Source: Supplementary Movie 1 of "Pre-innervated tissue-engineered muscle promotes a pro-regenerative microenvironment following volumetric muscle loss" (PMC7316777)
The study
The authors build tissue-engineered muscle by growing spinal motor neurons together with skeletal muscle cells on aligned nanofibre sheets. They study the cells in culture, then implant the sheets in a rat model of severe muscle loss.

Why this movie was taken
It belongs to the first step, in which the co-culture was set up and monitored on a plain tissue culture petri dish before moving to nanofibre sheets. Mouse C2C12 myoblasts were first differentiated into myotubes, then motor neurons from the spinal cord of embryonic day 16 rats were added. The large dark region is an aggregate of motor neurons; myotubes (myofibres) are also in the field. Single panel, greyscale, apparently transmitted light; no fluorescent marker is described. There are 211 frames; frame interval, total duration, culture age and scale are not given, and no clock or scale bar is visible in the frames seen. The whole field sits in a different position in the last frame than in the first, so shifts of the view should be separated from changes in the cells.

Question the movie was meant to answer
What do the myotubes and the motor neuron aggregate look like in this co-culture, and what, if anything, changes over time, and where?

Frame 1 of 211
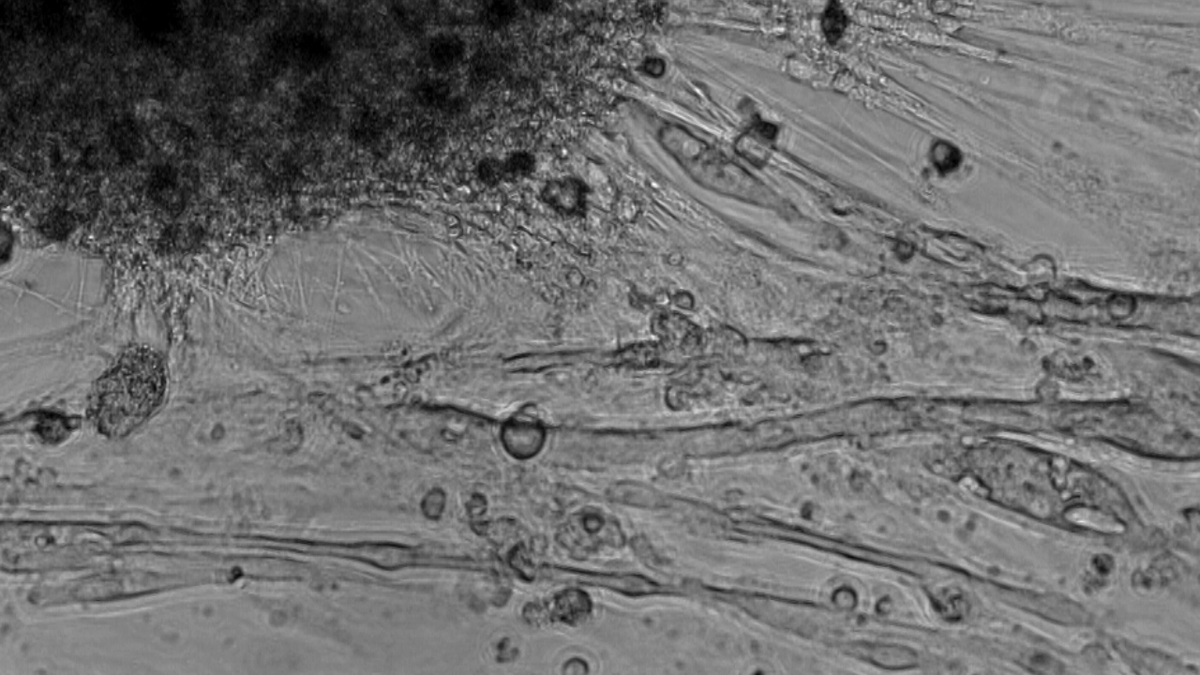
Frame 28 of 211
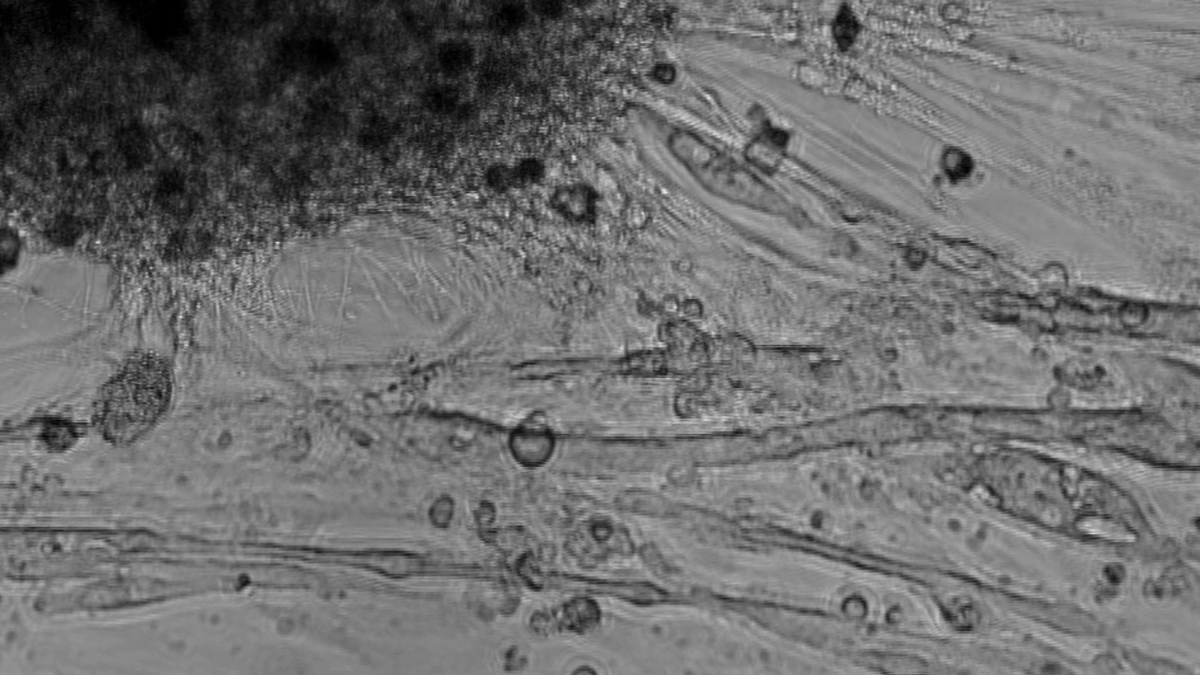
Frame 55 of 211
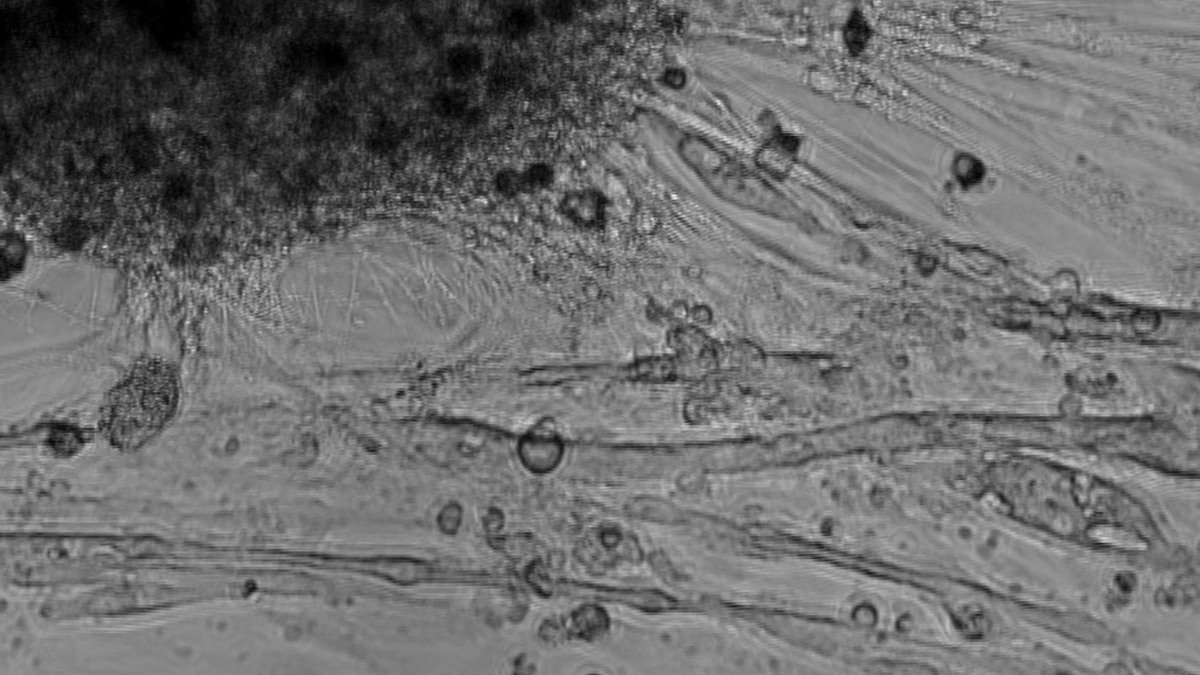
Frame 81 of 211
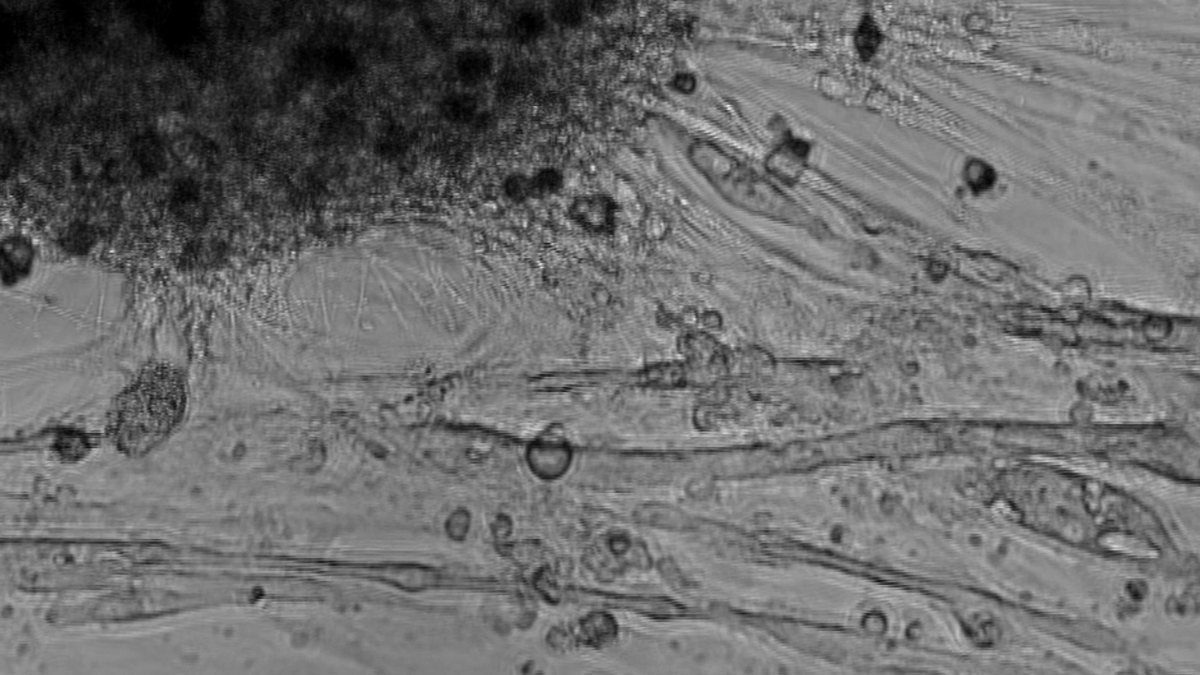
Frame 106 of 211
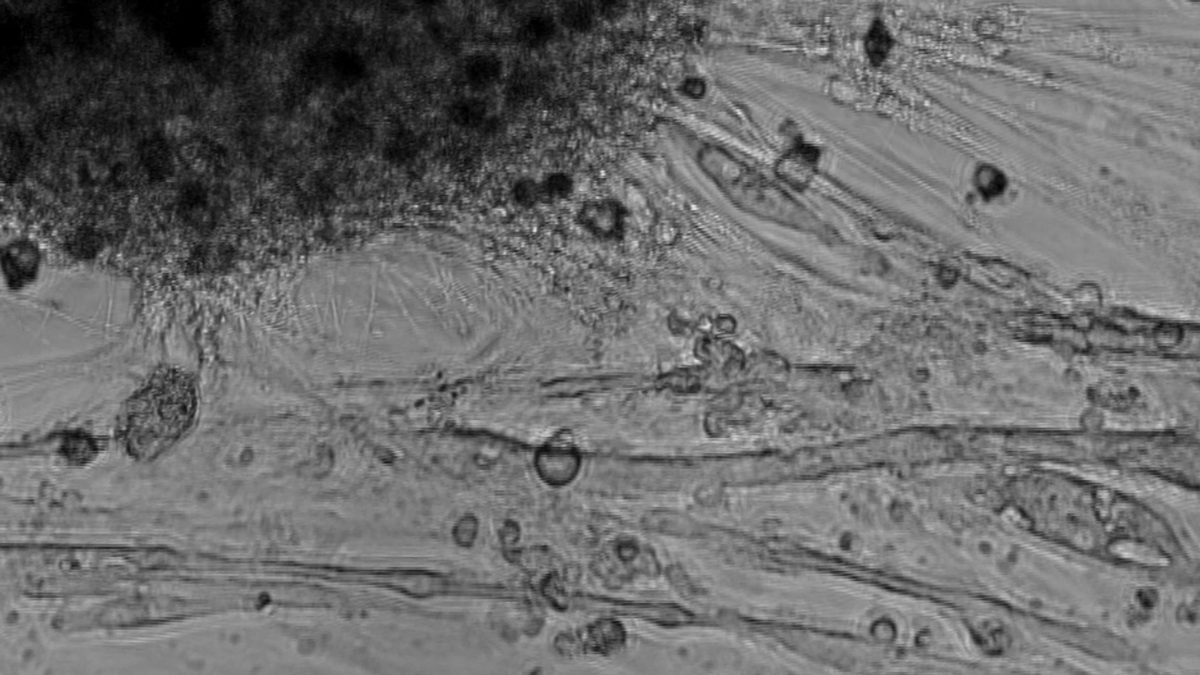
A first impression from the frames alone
One thin myotube contracts irregularly, with a close series in the middle of the movie. Seen: the round bodies on this fibre are displaced away from the stalk side and return, with onsets near frames 6, 60, 103, 116, 127, 154 and 179 (gaps 54, 43, 13, 11, 27, 25). Relaxation between the events at 116 and 127 is incomplete. Established: a muscle cell reactivated before its calcium is cleared starts shortening from a raised baseline. Inference: the drive comes in bursts instead of from a regular pacemaker. Bursts in the motor neuron network or clustered spontaneous excitability of the C2C12 myotube would look the same. The background mentions no contraction, so this is the main dynamic event of the movie.

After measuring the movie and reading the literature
Muscle fibre twitches irregularly and tugs nerve clump
One thin cultured muscle fibre shortens seven times at uneven intervals and pulls the attached nerve-cell clump with it, but seven twitches are too few to show that nerve bursts, rather than chance spontaneous twitching, set the timing.

What cannot be tested comes first. The first reader inferred burst drive. That needs receptor block, neuron-free cultures or a neural readout; none exists here. The one test available, clustering beyond chance, does not support it.

What moves. After removing smooth drift, magnification and rotation with eight still landmarks, one site jerks to the right seven times. The round bodies move 9 px; landmarks move 0.14 px or less in x and the thick myotube just below hardly moves. All seven listed onsets, frames 6, 60, 103, 116, 127, 154 and 179, are reproduced. Frame 1 looks like the tail of an earlier event.

Where the force arises. Displacement is greatest at the round bodies, drops steeply to their right and slightly reverses beyond x=840, so the shortening segment lies to their right. The rest of the fibre, the neurite sheet, the stalk clump (5 px) and the aggregate rim (1.5 px) move with it. Passive towing is the best reading but is inferred: no consistent lag is resolved.

Incomplete relaxation. It is clear before one event of seven, 127, where 42-69% of a peak remains in nine of nine patches. Before 116 the residue is no more than before frame 6. Peaks in the close series are not raised. Residual calcium and recoil of towed tissue would look alike.

Bursting. Six gaps are uneven, but random firing with a short dead time gives a spread this large 52% of the time and two gaps this short in a row 22%. Pooling both movies leaves this unchanged (P=0.64). Without a dead time the gaps are, if anything, more even than random. The test has only about 35% power against a plausible bursty pattern, so bursts are unproven, not excluded.

Repeat. In movie 2, one of one other movie, another myotube contracts at uneven gaps (CV 0.56 versus 0.58) with one close pair but no triplet; its picture refreshes only about every seven frames.

Source and literature. The paper presents both movies as spontaneous contraction. I found no timing analysis in the passages read. C2C12 muscle with rat spinal cord is already described as contracting with variable frequency at baseline, blocker-sensitive contraction is known, and cultured cord bursts. The finding is real but ordinary; only the map of this one myotube is added.

Side observation. The stalk clump sways about 1 px every 8 frames in three of three quiet spells, unlike the fibre. Cause unknown; vibration or fluid motion is not excluded.

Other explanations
1. Motor-neuron network bursts. For: cultured spinal cord bursts spontaneously; the fibre is joined to the aggregate; blockers stop or reduce contraction in related co-cultures. Against: no clustering beyond chance (low power); movie 2 shows no triplet. About 30%.
2. Muscle-intrinsic excitability or self-released acetylcholine. For: aneural constructs twitched at a rate not significantly different from co-cultures; aneural spontaneous twitching is cited in a check. Against: aneural human myotubes did not contract in a check. About 50%, alone or mixed with sparse nerve drive.
3. Residual calcium sets the raised start before 127. Compatible, but rests on 1 event and about one source image at the trough; recoil of towed tissue gives slow tails too. Cannot tell.
4. Drift, stage shake or editing. Excluded for the 9 px movement: landmarks are still and quiet-to-quiet flow is nil except at the registration border.
5. The aggregate contracts and pulls the fibre. Unlikely (<5%): displacement is largest at the cluster near the convergence point and fades into the aggregate.

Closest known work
Nearest: PMC7190368 (opened, passages). Rat spinal cord plus C2C12 muscle 'contracts spontaneously with variable frequency and magnitude at the baseline' (Fig 4b, from its legend); glutamate-receptor blockers nearly abolish it. Same: C2C12, rat cord, irregular spontaneous contraction. Differs: 3D strip force, intact cord segment, drug tests. What is left as new: only a frame-by-frame timing and displacement map of one myotube.
PMC7599749 (opened, passages): rat cord explants plus human myotubes, about 1.2 Hz, stopped by bungarotoxin; irregular spasms on recovery from tubocurarine; more arrhythmic contraction with other cord preparations.
PMC4605379 (opened, passages): spontaneous twitch with and without motor neurons; curare reduces it only with neurons.
PMC7064368 (opened, passages): rhythmic spontaneous contraction in some co-cultured strips.
PMC7198714 (opened, passages): bursts in cultured spinal cord, no muscle.

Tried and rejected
Whole-centre phase correlation as drift estimate (biased by the moving fibre). A first patch tracker failed on a library argument. Burstiness beyond chance: none. Summation in the close series: none. Larger contraction after longer rest: the largest peak follows the 54-frame gap but the 43-frame gap precedes the smallest, so not claimed. Consistent lag between aggregate and fibre: none; the stalk clump is one step late at 103 and one step early at 116, and the aggregate edge is one step late at 103. Other fibres contracting in quiet periods: none seen in difference maps apart from the stalk clump and a bright spot near the lower image border. Frame interval: not recoverable, so no rate in Hz.

